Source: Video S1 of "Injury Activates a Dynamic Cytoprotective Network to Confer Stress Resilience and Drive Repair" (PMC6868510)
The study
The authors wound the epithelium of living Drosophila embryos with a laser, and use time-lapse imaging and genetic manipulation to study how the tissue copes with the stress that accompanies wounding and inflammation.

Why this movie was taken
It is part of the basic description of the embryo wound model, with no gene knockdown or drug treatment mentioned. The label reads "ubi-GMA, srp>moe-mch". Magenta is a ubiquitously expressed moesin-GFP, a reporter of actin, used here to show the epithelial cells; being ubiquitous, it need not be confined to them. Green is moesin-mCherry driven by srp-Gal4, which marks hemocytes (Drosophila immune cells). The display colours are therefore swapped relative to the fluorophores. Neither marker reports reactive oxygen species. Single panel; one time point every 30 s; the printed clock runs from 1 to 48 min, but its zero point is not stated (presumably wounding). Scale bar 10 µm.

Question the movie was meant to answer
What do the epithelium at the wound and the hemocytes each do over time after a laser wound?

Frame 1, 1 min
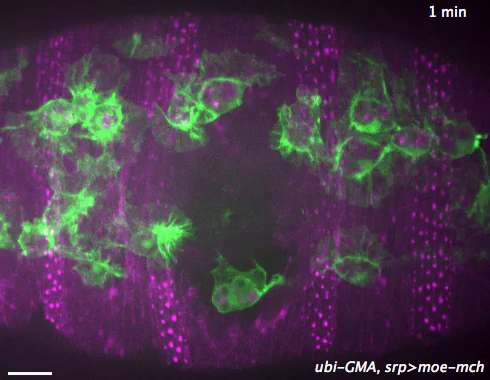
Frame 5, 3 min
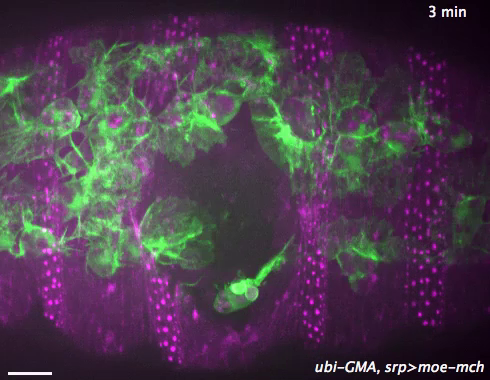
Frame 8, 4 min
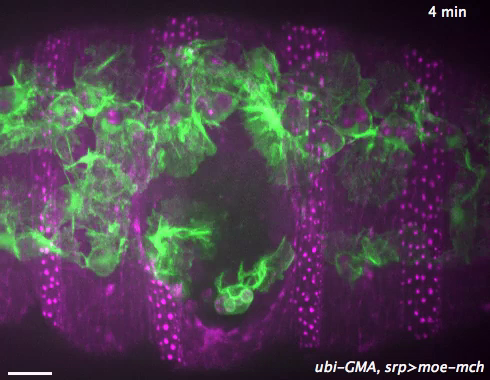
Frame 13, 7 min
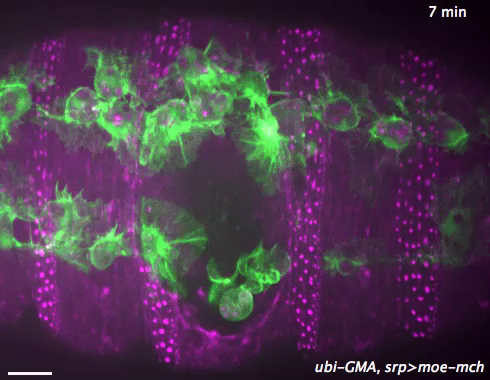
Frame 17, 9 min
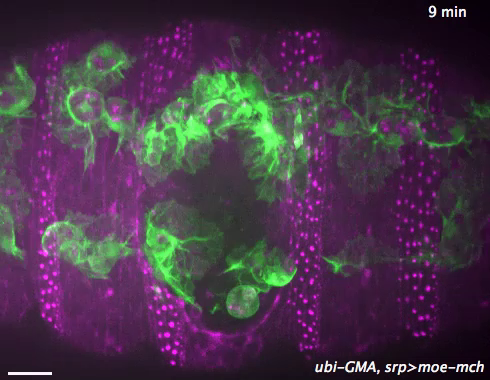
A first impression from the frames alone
A near-synchronous burst of hemocyte spreading a segment away, reversed within minutes. Seen: at clock 1 min these hemocytes are separate and fairly compact. By 2-3 min they form a broad, actin-rich network that also fills the space between the two hemocyte rows. By 6-7 min the network has retracted. The notes treat crowding, withdrawal and protrusion cycling separately. Read together, they look like one fast pulse that includes cells not touching the wound. Inference: this could be a shared transient cue (pressure or fluid flow, a calcium or purinergic signal, epithelial relaxation) that acts before directed recruitment. A focus or depth change just after ablation could also expose more cells.

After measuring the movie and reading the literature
Immune cells widen, then pull apart near wound
In one wounded fly embryo, immune cells beside the wound, already spread when filming starts, widen and then shrink or separate, most distinctively on the side the first reader did not name, but the time since wounding is uncertain and no unwounded or pre-wound film allows the cause to be tested.

The tests that would decide the cause cannot be run: there are no pre-wound frames, sham or unwounded hemocyte movies, z-stacks or calcium reporter, and this is one embryo. The four other movies opened cannot help.

What is seen is a rise and fall of hemocyte coverage on both flanks. The left goes from 0.49 to 0.64 by frame 3 and to 0.45 by frame 12; the right from 0.11 to 0.16 to 0.06. The reader's details do not all hold. The cells are not compact at the start: the left gap is already 94% covered. Regions peak at different times, from frames 2-3 to 5-7. The plainest left event is a separation, with a cell-free band opening at frame 10 and reaching about 13 um by frame 15.

A count goes against the named side. Only 7 of 35 left tiles (14 of 32 at the higher threshold) rise and fall in frames 1-10, and 13 of 16 (7 of 16) later windows do as well. On the right it is 14 of 27 (12 of 21), matched by 1 of 16 later windows, and this holds after brightness scaling and without frame 11, where the view appears to shift. Of two isolated cells, one pulses. The window was picked after seeing it.

At about 45% I favour ordinary protrusion and retraction in a crowded field, with left neighbours separating. Contact repulsion is known in these cells, but is inferred here and argued absent at wounds. It does not explain the right side, where sparse tiles pulse, so a shared cue stays possible at about 20%, and a depth change at about 20%.

The source paper adds a warning. Figure S2F, labelled 15 min post-wounding, looks like frame 3 of this movie, and S2H, labelled 45 min, looks like frames 16-17. Those frames are about 7 min apart by the clock. Either the labels or the clock mislead, so 'just after ablation' is unproven. S2F also draws a UV-A target on the left flank. The paper reports only rapid recruitment, and Figures 1, S1 and S2 measure no early spreading.

What is left as possibly new is narrow: a right-flank rise and fall in one embryo, cause and timing untested. Hemocyte films starting before ablation, with sham controls and isolated cells scored separately, would test it.

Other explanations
A. Shared transient cue, about 20%. For: the right-side result above, on the side away from the fan-shaped cell; a published epithelial calcium wave is fast (6.9 um/s) and reaches about 39 um. Against: left tiles not unusual, 1 of 2 isolated cells, peaks not synchronous. Timing: Figure S2F, labelled 15 min post-wounding, looks like frame 3 of this same movie, so the change may not follow ablation directly.
B. Depth/stack change as main cause, about 20%. For: discontinuities at frames 11 and 40. Against: edges and bridges move between frames; right-side result holds on frames 1-10 and with scaled brightness.
C. UV-A exposure near the left flank, about 5%. For: Figure S2F draws the UV-A target box on the left flank of what looks like this embryo. Against: Video S1 legend mentions no UV-A; the panel may be only a location guide; it would not explain the right side.
D. Bulk tissue recoil or fluid displacement, about 5%. Against: lower denticle belts stay within a few pixels.
Remainder: unidentified.

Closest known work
Nearest, opened: PMC4398973, colliding hemocytes couple, retract lamellae synchronously and separate. Same: joined then retracting lamellae. Differs: pairs in developmental dispersal, no wound. Left as new: only a right-side rise and fall beside one wound, cause unknown.
PMC3629559 (opened): wound calcium wave; hemocytes counted at 20 min, no early shape in passages read.
PMC4985561 (opened): hemocyte tracks, attractant inferred; contact inhibition argued absent at wound.
PMC12254109 (opened): attractant 100-300 um2/min, response to 100 um over 20 min; migration bias, not area.
PMC6432709 (opened): lamellipodial area in embryonic macrophages; no wound pulse in passages read.
PMC9616804 (opened): Piezo, calcium and recruitment; no early spreading in passages read.
PMC11519390 (opened): lamellipodia within 3 min of ablation, but in epidermal cells.
PMC8728012 (abstract only): hemocyte spreading at larval wounds after adhesion.

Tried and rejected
Left-flank burst as unusual: tile test negative (13 of 16 and 7 of 16 later windows as high). Single synchronous pulse: not supported by peak times. Compact cells at frame 1: rejected. Crowding as the whole explanation: not supported, since sparse tiles pulse more often and the right side is the unusual one. Brightness loss as sole cause: right result holds with scaled thresholds. Large recoil: belts stable. Denticle sharpness as depth test: inconclusive. Positive control for the discontinuity test: frame 40, visible by eye and flagged.

